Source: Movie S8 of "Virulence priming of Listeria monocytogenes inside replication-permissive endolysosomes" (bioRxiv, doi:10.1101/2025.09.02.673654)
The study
The authors infect human epithelial cell lines with the bacterium Listeria monocytogenes and study eSLAPs, membrane-bound compartments inside the host cell, already known from earlier work, in which some of the bacteria can stay for a time instead of living in the cytosol. They ask how these compartments form and change, and what state their membrane is in.

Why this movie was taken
To follow a marker of membrane damage in live infected cells. LoVo cells (human colon adenocarcinoma) stably express EGFP-Gal8 (cyan); galectin-8 is a host lectin that accumulates where sugars normally hidden inside compartments become exposed by damage to the membrane. The bacteria express mCherry (orange) and were added at a multiplicity of infection of 20. Live spinning disk microscopy, single panel, maximum projection of z-stacks. The printed clock gives time after infection, from 02h47m to 07h41m, over 43 frames (about 7 min apart, worked out from the clock). Scale bar 10 µm.

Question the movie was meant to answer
Where is the galectin-8 signal relative to the bacteria, and does its location or brightness change over time?

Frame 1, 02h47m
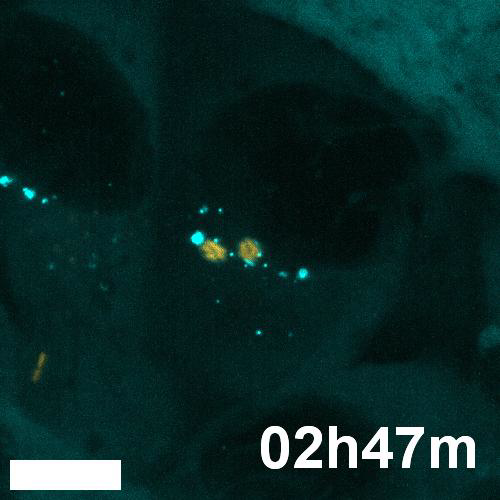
Listeria enters epithelial cells inside a plasma-membrane-derived vacuole and, as known from other work, perforates it with listeriolysin O and phospholipases to reach the cytosol. Galectin-8 is the host's sensor for that breach: it normally diffuses through the cytosol, but binds the glycans lining a vacuole's inner face once a tear exposes them, and can then recruit autophagy through NDP52. The experiment asks whether eSLAP membranes carry this damage mark, and whether they keep it.

At nearly three hours, damage has already occurred in these LoVo cells. EGFP-Gal8 forms a dim cytosolic pool, weaker over the nuclei, plus intense puncta beside the nuclei of two neighbouring cells. In the central cell, two compact, rounded bacterial masses about 2 µm across sit by the nucleus, probably several bacteria packed within a membrane, so they are candidate eSLAPs. Gal8 does not coat them evenly: one abuts a large bright body, while the other carries small patches on its edge. These could be damaged parts of the same membrane, or separate torn vacuoles or remnants lying close by, since the projection merges depths. A lone rod in the neighbouring cell's area has no Gal8, fitting a bacterium that is free in the cytosol, in an intact vacuole, or outside the cell.

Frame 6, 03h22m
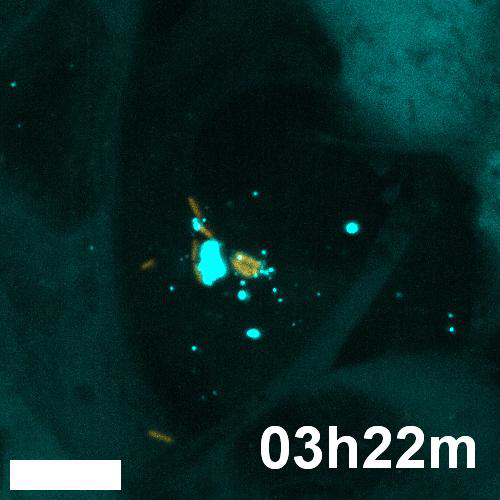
The left-hand eSLAP candidate ruptures abruptly while its neighbour holds. At 02h54m its packed bacteria are still uncoated, but by 03h01m EGFP-Gal8 covers the whole mass. So in about 7 minutes the membrane probably tore widely enough to let Gal8 reach its luminal glycans. This cell's cytosolic Gal8 dims by nearly a third in the same step and does not recover, while adjacent cells keep theirs, suggesting that the exposed glycans soaked up much of the soluble pool.

From 03h08m, Gal8-negative rods appear beside the coated body, which becomes lobed and increasingly separate from them. Most likely, bacteria are leaving into the cytosol and a glycan-rich membrane remnant stays behind, though the bright Gal8 could hide bacteria still inside.

The second mass acquires only edge puncta, so rupture is decided compartment by compartment. It is already growing: its outline goes from about 1.9 by 1.7 to 2.6 by 1.8 µm and its total mCherry rises about 1.6-fold since 02h47m, probably because its bacteria multiply inside. The left mass's sudden coating makes it likelier that its earlier Gal8 body was a separate, already damaged structure.

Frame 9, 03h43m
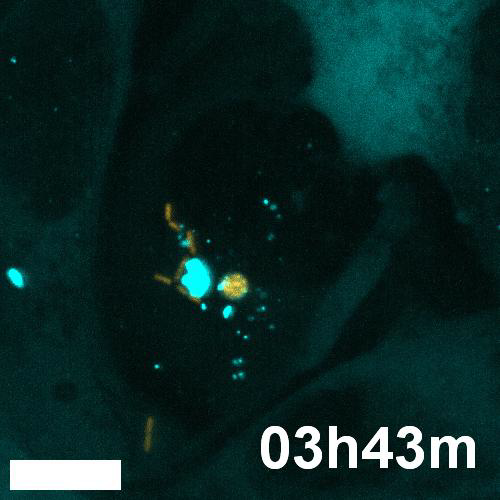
The two compartments now follow different paths. The second eSLAP candidate still confines its bacteria, which stay packed in a mass about 2.2 by 2.0 µm that rounds up by 03h43m. Bright Gal8 sits only in patches at its edge, which could be small local tears or damaged vesicles touching it. A faint, even Gal8 veil over its face is becoming detectable, about twice the level over free rods, so the membrane is probably slightly damaged rather than fully sealed. Its outline does not clearly enlarge in these 21 minutes, but its mCherry rises by nearly a fifth, so bacteria probably keep multiplying within a rounder compartment.

The ruptured compartment's remnant stays intensely Gal8-positive and becomes more compact, while uncoated rods remain around it. This supports bacterial escape with the damaged membrane left behind. One rod is now bent into two short segments, probably dividing in the cytosol. The soluble Gal8 pool has not recovered, so the lectin probably remains bound.

Two large Gal8 bodies away from the bacteria give way to clusters of smaller, dimmer puncta, consistent with damaged membrane fragmenting or being cleared, though seven-minute gaps leave their identity uncertain.

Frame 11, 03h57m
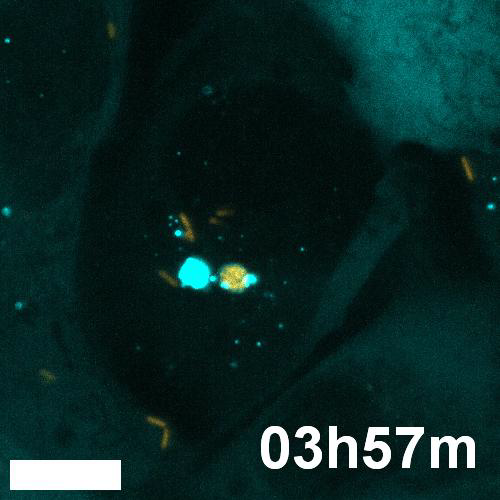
The second eSLAP candidate gains damage mark but still does not rupture. By 03h50m a bright Gal8 patch sits on the side facing away from the ruptured compartment, opposite the older patch, and by 03h57m it bulges outward. A separate Gal8 body close to the compartment disappears as this patch appears, so a damaged vesicle may have docked there; a local tear is the alternative. The faint Gal8 veil over the whole face also strengthens to about 1.6 times its 03h43m level, which fits mild damage spread over the membrane. It stays far weaker than the sudden engulfment of the neighbour, and the bacteria remain packed in a slowly growing mass, now about 2.4 by 2.2 µm.

The ruptured compartment's remnant rounds up, keeping its strong Gal8, while fewer rods remain against it and two uncoated ones appear nearer the nucleus. The escaped bacteria are probably dispersing, perhaps by actin-based motility, though actin is unlabelled. The lone straight rod has become two hinged segments, as expected for a dividing Listeria. Scattered Gal8 puncta thin out, yet the soluble pool stays low, so most lectin is probably still held on the large remnant.

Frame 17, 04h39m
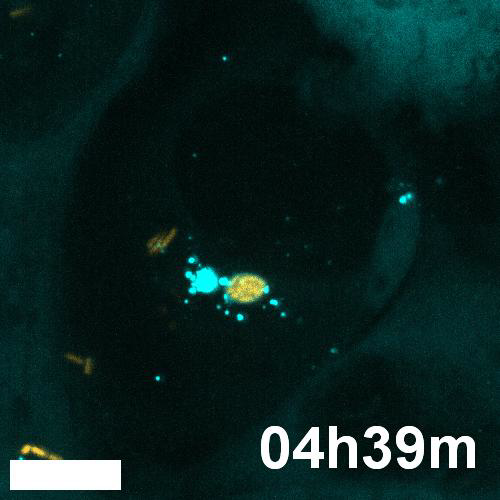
The surviving eSLAP candidate keeps growing while its membrane stays lightly marked by Gal8. Its packed bacteria spread from about 2.4 by 2.2 to 3.3 by 2.4 µm, and their total mCherry rises about 1.5-fold in 42 minutes, so division inside an expanding membrane is likelier than a change in orientation. A weak, even Gal8 veil persists over the whole mass, several times the level over free rods, but it does not intensify. The membrane therefore seems mildly damaged yet still able to confine bacteria.

The bulging rim patch from 03h57m stands off the compartment as a separate body by 04h04m. Other rim patches then come and go, and small puncta lie beyond them. This favours mobile damaged vesicles touching the compartment, or damaged membrane being shed from it, over a lasting large tear.

The ruptured compartment's remnant becomes lobed, with small Gal8 bodies budded around it, so the damaged membrane is probably fragmenting, perhaps through autophagic clearance. The soluble Gal8 pool remains low. A thin Gal8 thread appears near the top of the cell at 04h18m. Escaped rods regroup at changing places near the nucleus, mostly uncoated, consistent with cytosolic movement.

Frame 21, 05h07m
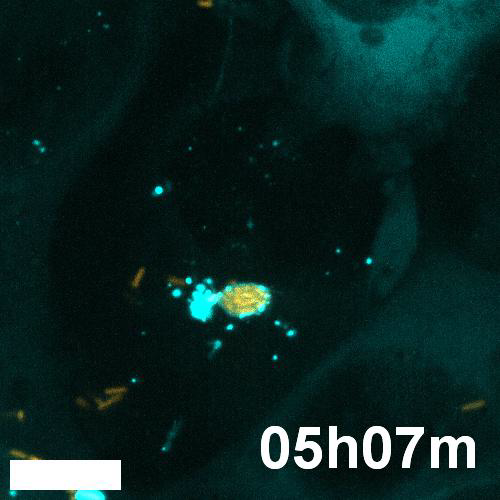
The surviving eSLAP candidate keeps expanding, and its membrane now carries strong damage mark along more of its edge. Its packed bacteria spread from about 3.3 by 2.4 to 3.9 by 2.5 µm, with a further fifth more mCherry, which strengthens the case for replication inside a growing membrane. Until 05h00m bright Gal8 forms only a few changing spots on it, above the steady faint veil, but at 05h07m patches line much of the side facing away from the remnant and part of the lower edge. Several small tears in a stretched membrane could produce this, as could more damaged vesicles docking; the bacteria remain packed, so there is no rupture like its neighbour's.

The neighbour's remnant becomes a cluster of lobes and small bodies, supporting fragmentation, though it is still intensely Gal8-positive. Thin Gal8 threads like the one at 04h18m become frequent from 04h53m, some tipped by a punctum: either membrane tubules or fast vesicles smeared during acquisition.

In the lower left, a rod that was hinged at 04h39m appears as two by 04h46m, completing its probable division. Other Gal8-negative rods change position between frames, as cytosolic bacteria would.

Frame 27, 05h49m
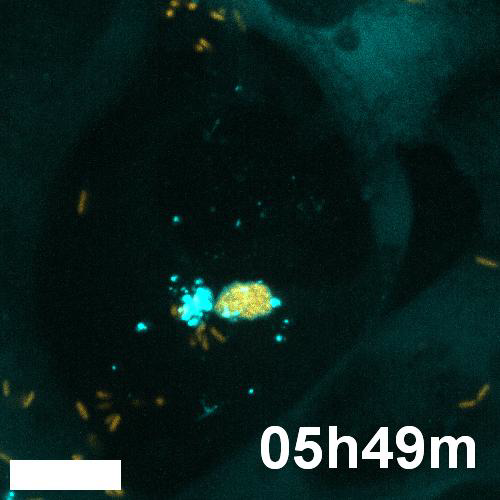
The surviving eSLAP candidate keeps growing without slowing, and the damage mark along its edge does not progress to rupture. The bacterial mass reaches about 4.9 by 2.9 µm, and its total mCherry rises about 1.5-fold in 42 minutes. That implies a doubling time of roughly an hour or a little more, at the fast end of the 102 ± 36 minutes reported for bacteria in eSLAPs of LoVo cells [PMC7580998]. It stays tightly packed, so its boundary still confines bacteria.

The lining at 05h07m breaks into fewer bright patches, and from 05h28m Gal8 gathers into a persistent bright body at the end away from the remnant. Damaged membrane may be sorted into one domain, or a damaged vesicle may be docked there. The weak veil over the whole face strengthens by about a third, however, so mild damage also seems to accumulate across the membrane.

Uncoated rods become more numerous, in clusters and hinged pairs, consistent with cytosolic replication plus arrivals from elsewhere. Some lie beneath the remnant and the compartment, but with no loss of the packed mass, release from it is not evident.

The remnant loosens into more separate lobes yet stays strongly Gal8-positive, so clearance is slow. A curved, punctum-tipped Gal8 thread at 05h42m, then a branched one, favour membrane tubules over smeared vesicles.

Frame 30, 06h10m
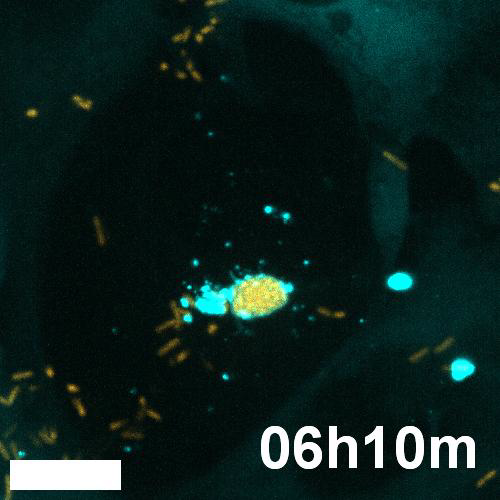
Two new vacuoles rupture in or at the border of the lower-right neighbouring cell. At 05h56m EGFP-Gal8 forms a rod-shaped coat about 3 µm long beside two uncoated rods; it becomes lobed, then compact. A second coat appears at 06h03m near the cell border, where an uncoated rod lay 7 minutes earlier. A rod tip projects from it, but by 06h10m the compact body has no rod visible beside it. Escape leaving a membrane remnant, as in the central cell, fits both. The border location and late timing suggest cell-to-cell spread, which is known to place Listeria in a double-membrane vacuole, but late primary entry is possible.

The eSLAP candidate becomes rounder, about 4.9 by 3.3 µm, with bright Gal8 still in rim patches, its end body in place and a weak veil over the rest. It remains packed while uncoated rods crowd beneath it at 06h03m and then disperse, so they probably moved through the cytosol rather than being released from it. The central cell's soluble Gal8, steady since 03h01m, begins a second decline, as if more lectin were binding damaged membrane.

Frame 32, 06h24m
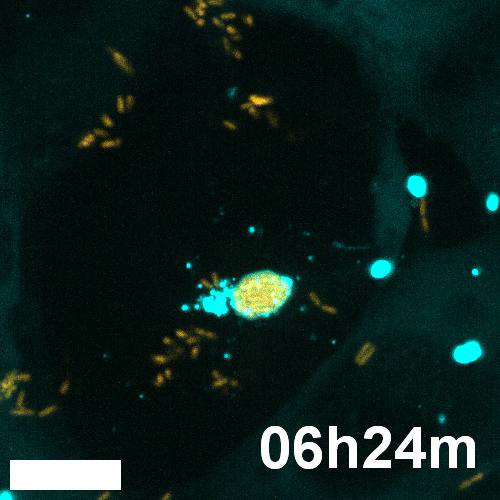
Bacteria near the cell borders keep tearing vacuoles open, and one escape is now caught in steps. A rod by the right-hand border had no Gal8 at 06h10m. At 06h17m EGFP-Gal8 marks a bulb with a tail along a rod there, with faint fragments at its tip. By 06h24m the Gal8 has drawn into a compact body, and a two-segment rod extends from it uncoated. This supports the membrane being stripped off and retracting as the bacterium leaves. New Gal8 bodies also appear at the field's right and lower-left edges, and the border body from 06h03m persists, so clearance is slow there too. Cell-to-cell spread remains the likelier source.

The upper-right neighbour, until now the brightest in soluble Gal8, fades by about a third in these 14 minutes, while the small cell beside it does not. No coat is visible there, so its lectin may be captured outside the field, or the cell may be withdrawing from the imaged depth.

The eSLAP candidate widens slightly, to about 5.0 by 3.5 µm. Gal8 now forms a thinner, more continuous rim, and the veil over its face strengthens, so mild damage is spreading over the membrane though the bacteria stay packed. Uncoated rods multiply in clusters across the central cell.

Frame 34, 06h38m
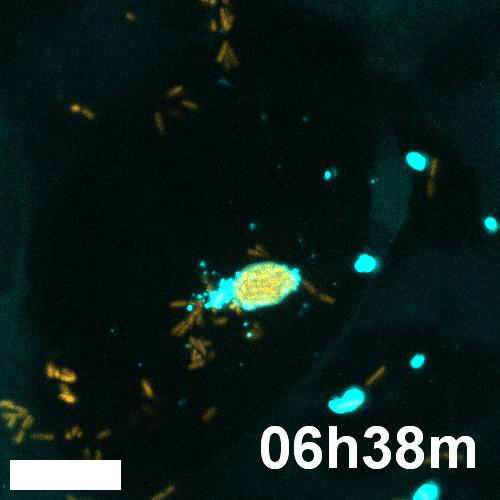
In the lower-right cell, another vacuole ruptures, which shows that a bacterium without EGFP-Gal8 is not necessarily cytosolic. Two rods lie tightly side by side and uncoated at 06h24m and 06h31m; by 06h38m a lobed Gal8 body about 3 µm long has appeared beside them, with only one rod visible outside. The pair was probably in a sealed vacuole that tore, and the other rod may be hidden in the Gal8 body. Another new body, at the lower edge, appears at 06h31m touching a previously uncoated rod. This cell's soluble Gal8 drops by nearly a third between 06h31m and 06h38m, fitting capture by newly exposed glycans, while the wedge of cytosol by the central cell stays bright. An older Gal8 body, probably the same one followed as it moves, appears smaller, down from about 2.7 to 1.4 µm, either because it compacts or because it is leaving the imaged depth.

The eSLAP candidate lengthens to about 5.6 by 3.6 µm and keeps a nearly continuous Gal8 rim around packed bacteria. Gal8 over its face is now nearly three times its 03h43m level, favouring sustained, slowly accumulating membrane damage without release. Uncoated rods regroup around its neighbour's remnant.

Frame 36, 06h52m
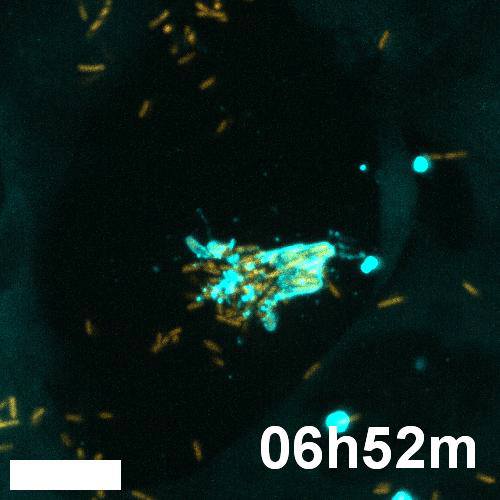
The surviving eSLAP candidate finally ruptures, after about four hours in which its bacterial signal rose roughly tenfold under a weak but growing Gal8 coat. At 06h45m it is still a packed, rimmed oval, but the Gal8 joining it to the old remnant has become a smooth, tapered streak that overlaps more bacterial signal, possibly the first bulging or leakage on that side. By 06h52m its outline is angular and open there, with uncoated rods spilling out. EGFP-Gal8 now outlines individual rods inside as well as the rim, and the brightly marked area at the site rises from about 24 to 41 µm², so glycans have been exposed over much of the inner face. The bacteria loosen from a dense mass into separate rods, confirming that the membrane had been confining them. Some still lie within Gal8 folds or sleeves, so release is incomplete. The opening is away from the persistent Gal8 end body, so that mark did not predict where the membrane would fail. Bacterial crowding and continued listeriolysin O or phospholipase attack probably contributed. The central cell's soluble Gal8 reaches its lowest level.

In the lower-right cell, the lobed body rounds up with a rod projecting from it, supporting a hidden bacterium leaving. A nearby compact remnant turns dim and blurred from 06h45m, more like movement out of the imaged depth than clearance.

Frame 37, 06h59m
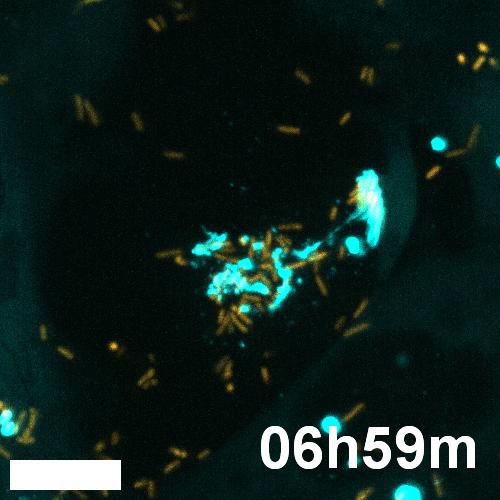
The ruptured eSLAP candidate now breaks apart, and its damaged membrane is pulled into pieces as its bacteria scatter. The angular compartment of 06h52m is gone. One Gal8-rich sheet about 7 µm long lies against the right-hand cell border, displaced by roughly 8 µm, and a thin Gal8 strand runs back from it toward crumpled ribbons at the old site. That strand suggests membrane stretched under tension, making a torn-off fragment likelier than a separate vacuole rupturing there. Bacteria still held in the sheet may be propelling it by actin-based motility; motor-driven transport is an alternative.

At the old site, many rods are now distinct and mostly uncoated, some fanning out below the ribbons, so release is much further along. The sheet still overlaps bacterial signal, so some bacteria probably remain trapped in membrane.

In the lower-right cell, more of the rod beside the rounded Gal8 body is now exposed, supporting its escape. Gal8 bodies also appear beside the rods at the lower-left edge, either from a new rupture or carried into view.

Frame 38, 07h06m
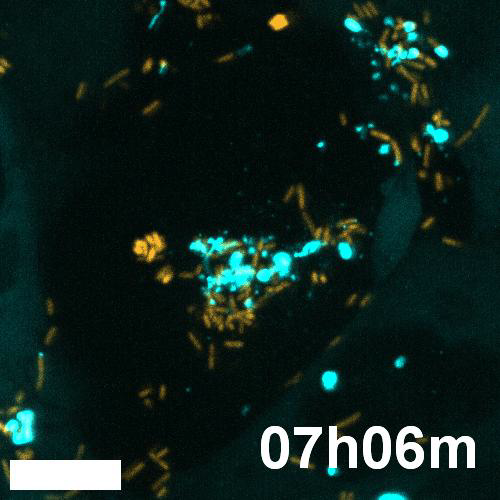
The torn eSLAP's membrane now collapses and disperses, and little of the bacterial release seems left to complete. The Gal8-rich sheet and its strand are gone from the right-hand border, leaving uncoated rods. About 14 µm away, near the upper-right border, a crowd of rods mixed with compact Gal8 bodies has appeared. Division cannot supply that many in 7 minutes. The crowd's total mCherry is close to that of the sheet at 06h59m, so the sheet probably travelled there and fragmented, though another compartment rupturing or moving into view is possible. At the old site, ribbons round into lobes and puncta while freed rods spread below.

Several rods elsewhere carry Gal8 at one pole or along a trailing thread, suggesting that escaping bacteria drag membrane scraps. At the lower-left edge, EGFP-Gal8 now forms a box-shaped coat where paired rods were uncoated, favouring a fresh vacuole rupture there. In the lower-right cell, the rounded body has no attached rod, so separation looks complete. The small remnant that had dimmed nearby is bright again at the same place, so it had moved in depth and was not cleared.

Dense, Gal8-negative bacterial clumps also appear; whether membrane encloses them is unclear.

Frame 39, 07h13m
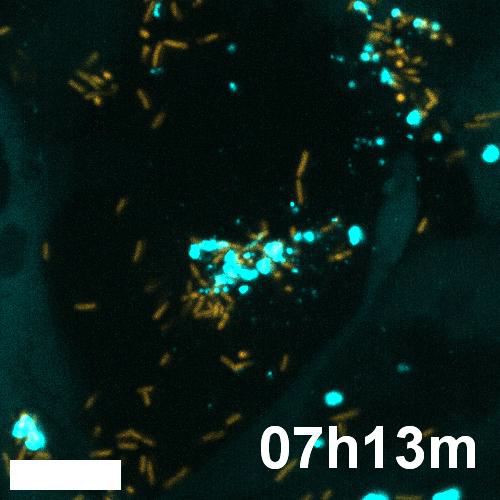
The damaged membrane is condensing while the freed bacteria disperse. At the old eSLAP site, Gal8-marked ribbons thicken into smoother lobes and small puncta thin out, probably as the scraps fold up or cluster for clearance. Rods still thread between the lobes, so some may remain entangled, but the group below is uncoated and many others are now scattered singly or in pairs across the cell.

The dense Gal8-negative clumps left of this site are gone within 7 minutes, leaving no damage mark. A loose group of uncoated rods appears about 16 µm away, toward the upper left. The clumps may have been cytosolic bacteria that dispersed, or sealed compartments that moved out of depth; a rupture there is unsupported.

At the lower-left edge, the box-shaped coat collapses into two lobes, repeating the sequence of rupture then compaction. The upper-right crowd spreads out, its Gal8 bodies mostly separate from the rods. The central cell's soluble Gal8 remains depleted, so the remnants probably still hold it.

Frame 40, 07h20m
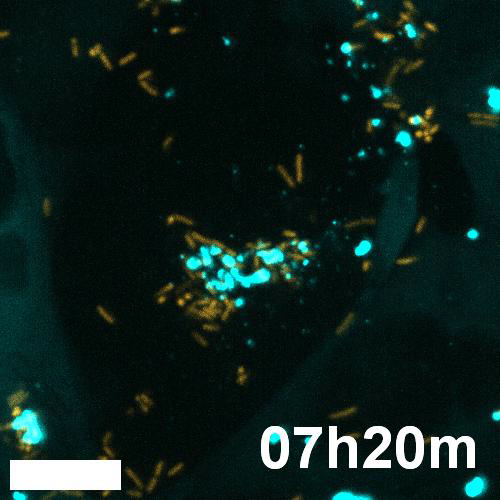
The freed bacteria keep spreading through the cytosol while the torn membrane goes on compacting. At the old eSLAP site, some of the smooth lobes of 07h13m have become rounder Gal8 bodies and others form a long curved one. The brightly marked area shrinks from about 23 to 20 µm² without a gain in the number of pieces, so the scraps are folding up or being lost rather than breaking into many fragments. They stay intensely marked, with rods between them, while the tight group below remains uncoated. The upper-right crowd thins, its Gal8 bodies become smaller, and one rosette of short or end-on bacteria surrounds a Gal8 body, perhaps still tethered to membrane. The loose upper-left group scatters into single rods and pairs without gaining Gal8, supporting a cytosolic location.

A hinged rod above the old site now appears as two rods in a V, fitting completed division. At the lower-left edge, the Gal8 lobes merge into one body with more bacteria exposed around it, consistent with continuing escape.

In the lower-right cell, the rounded remnant has left its position, with another body several micrometres away; transport is likelier than clearance within 7 minutes, but its identity is uncertain.

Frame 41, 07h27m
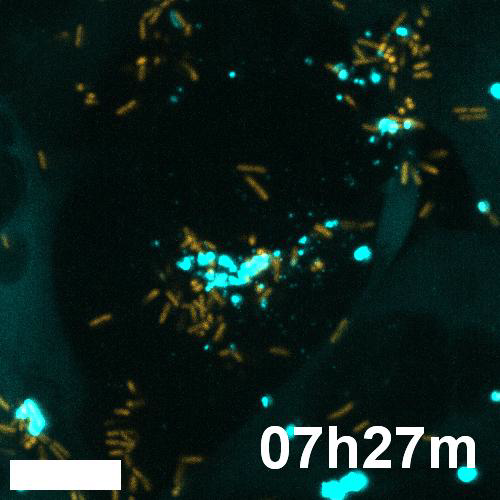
The freed bacteria keep spreading, while the torn eSLAP membrane gathers in places. At the old site, the separate Gal8 bodies on the right give way to one oblique mass about 3.5 µm long that overlaps bacterial signal, so some bacteria may still be held in membrane or lie at another depth. A broken line of small Gal8 bodies extends from this site toward the right-hand border, some beside rods, probably carried by transport or dragged by bacteria.

The tight uncoated group below loosens into individual rods, confirming it was not firmly confined. A ladder-like row of uncoated rods appears in the lower left, too many for division alone in 7 minutes. They probably moved in or came into depth, and lack of Gal8 does not prove they are cytosolic. The V-shaped pair shifts 3–4 µm together, perhaps still linked after division.

The remnants stay bright and the soluble Gal8 pool stays low, so clearance remains slow.

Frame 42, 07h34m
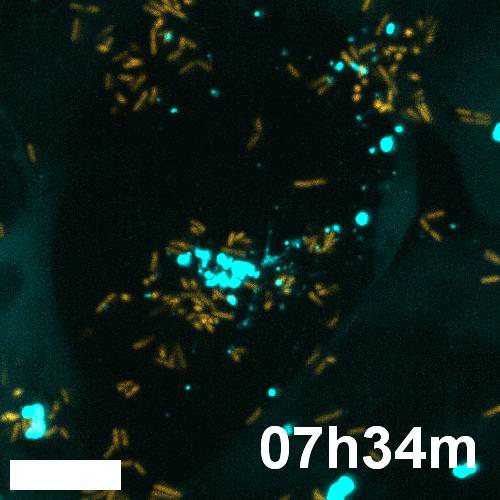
The damaged membrane keeps separating from the bacteria and rounding up. Near the upper-right border, the EGFP-Gal8 body that rods crossed at 07h27m is now a smooth sphere with two small satellites and no rods attached, so its bacteria have probably slipped free. A rod-length Gal8 streak lies along a rod in the crowd above, possibly a membrane sleeve still in place.

At the old eSLAP site, the oblique mass folds into the lobed cluster and overlaps less bacterial signal, consistent with trapped bacteria leaving. A fine, branched Gal8 thread rises from its right end, probably a membrane tubule under pull.

The lower-left ladder disperses into pairs and single rods without Gal8, favouring cytosolic bacteria over a sealed vacuole. The upper-left group roughly doubles, too fast for division alone, so bacteria probably moved in or came into depth. The V-shaped pair is replaced by two rods about 6 µm apart; if these are the same bacteria, they have now separated. Soluble Gal8 stays depleted.

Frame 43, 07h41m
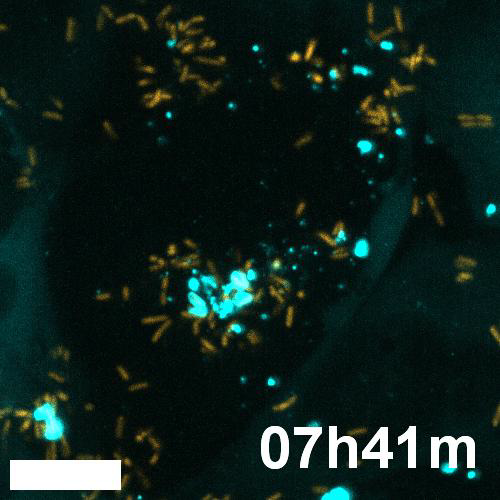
The old eSLAP's damaged membrane has not fully parted from its bacteria. The Gal8 mass at that site opens into separate bodies, two of them rod-shaped, about 2 µm long and meeting in a V. Their paler interiors suggest that EGFP-Gal8 overlaps bacteria, so some are probably still sheathed, though depth overlap could mimic this. The 07h34m reading that trapped bacteria were leaving was therefore too simple. The branched thread is gone, leaving scattered puncta, so that tubule probably retracted or broke up.

Elsewhere, separation continues. The rod-length Gal8 streak in the upper-right crowd has become a short, thick bar without a rod, as expected if a sleeve was shed and contracted. The uncoated group beneath the old site has scattered, while the large round remnants stay bright and shift only 2–3 µm.

When the movie ends, this cell's soluble Gal8 remains depleted. Gal8 thus marks mainly torn membrane: most bacteria are uncoated, and remnants of the late rupture persist at least 49 minutes after it.

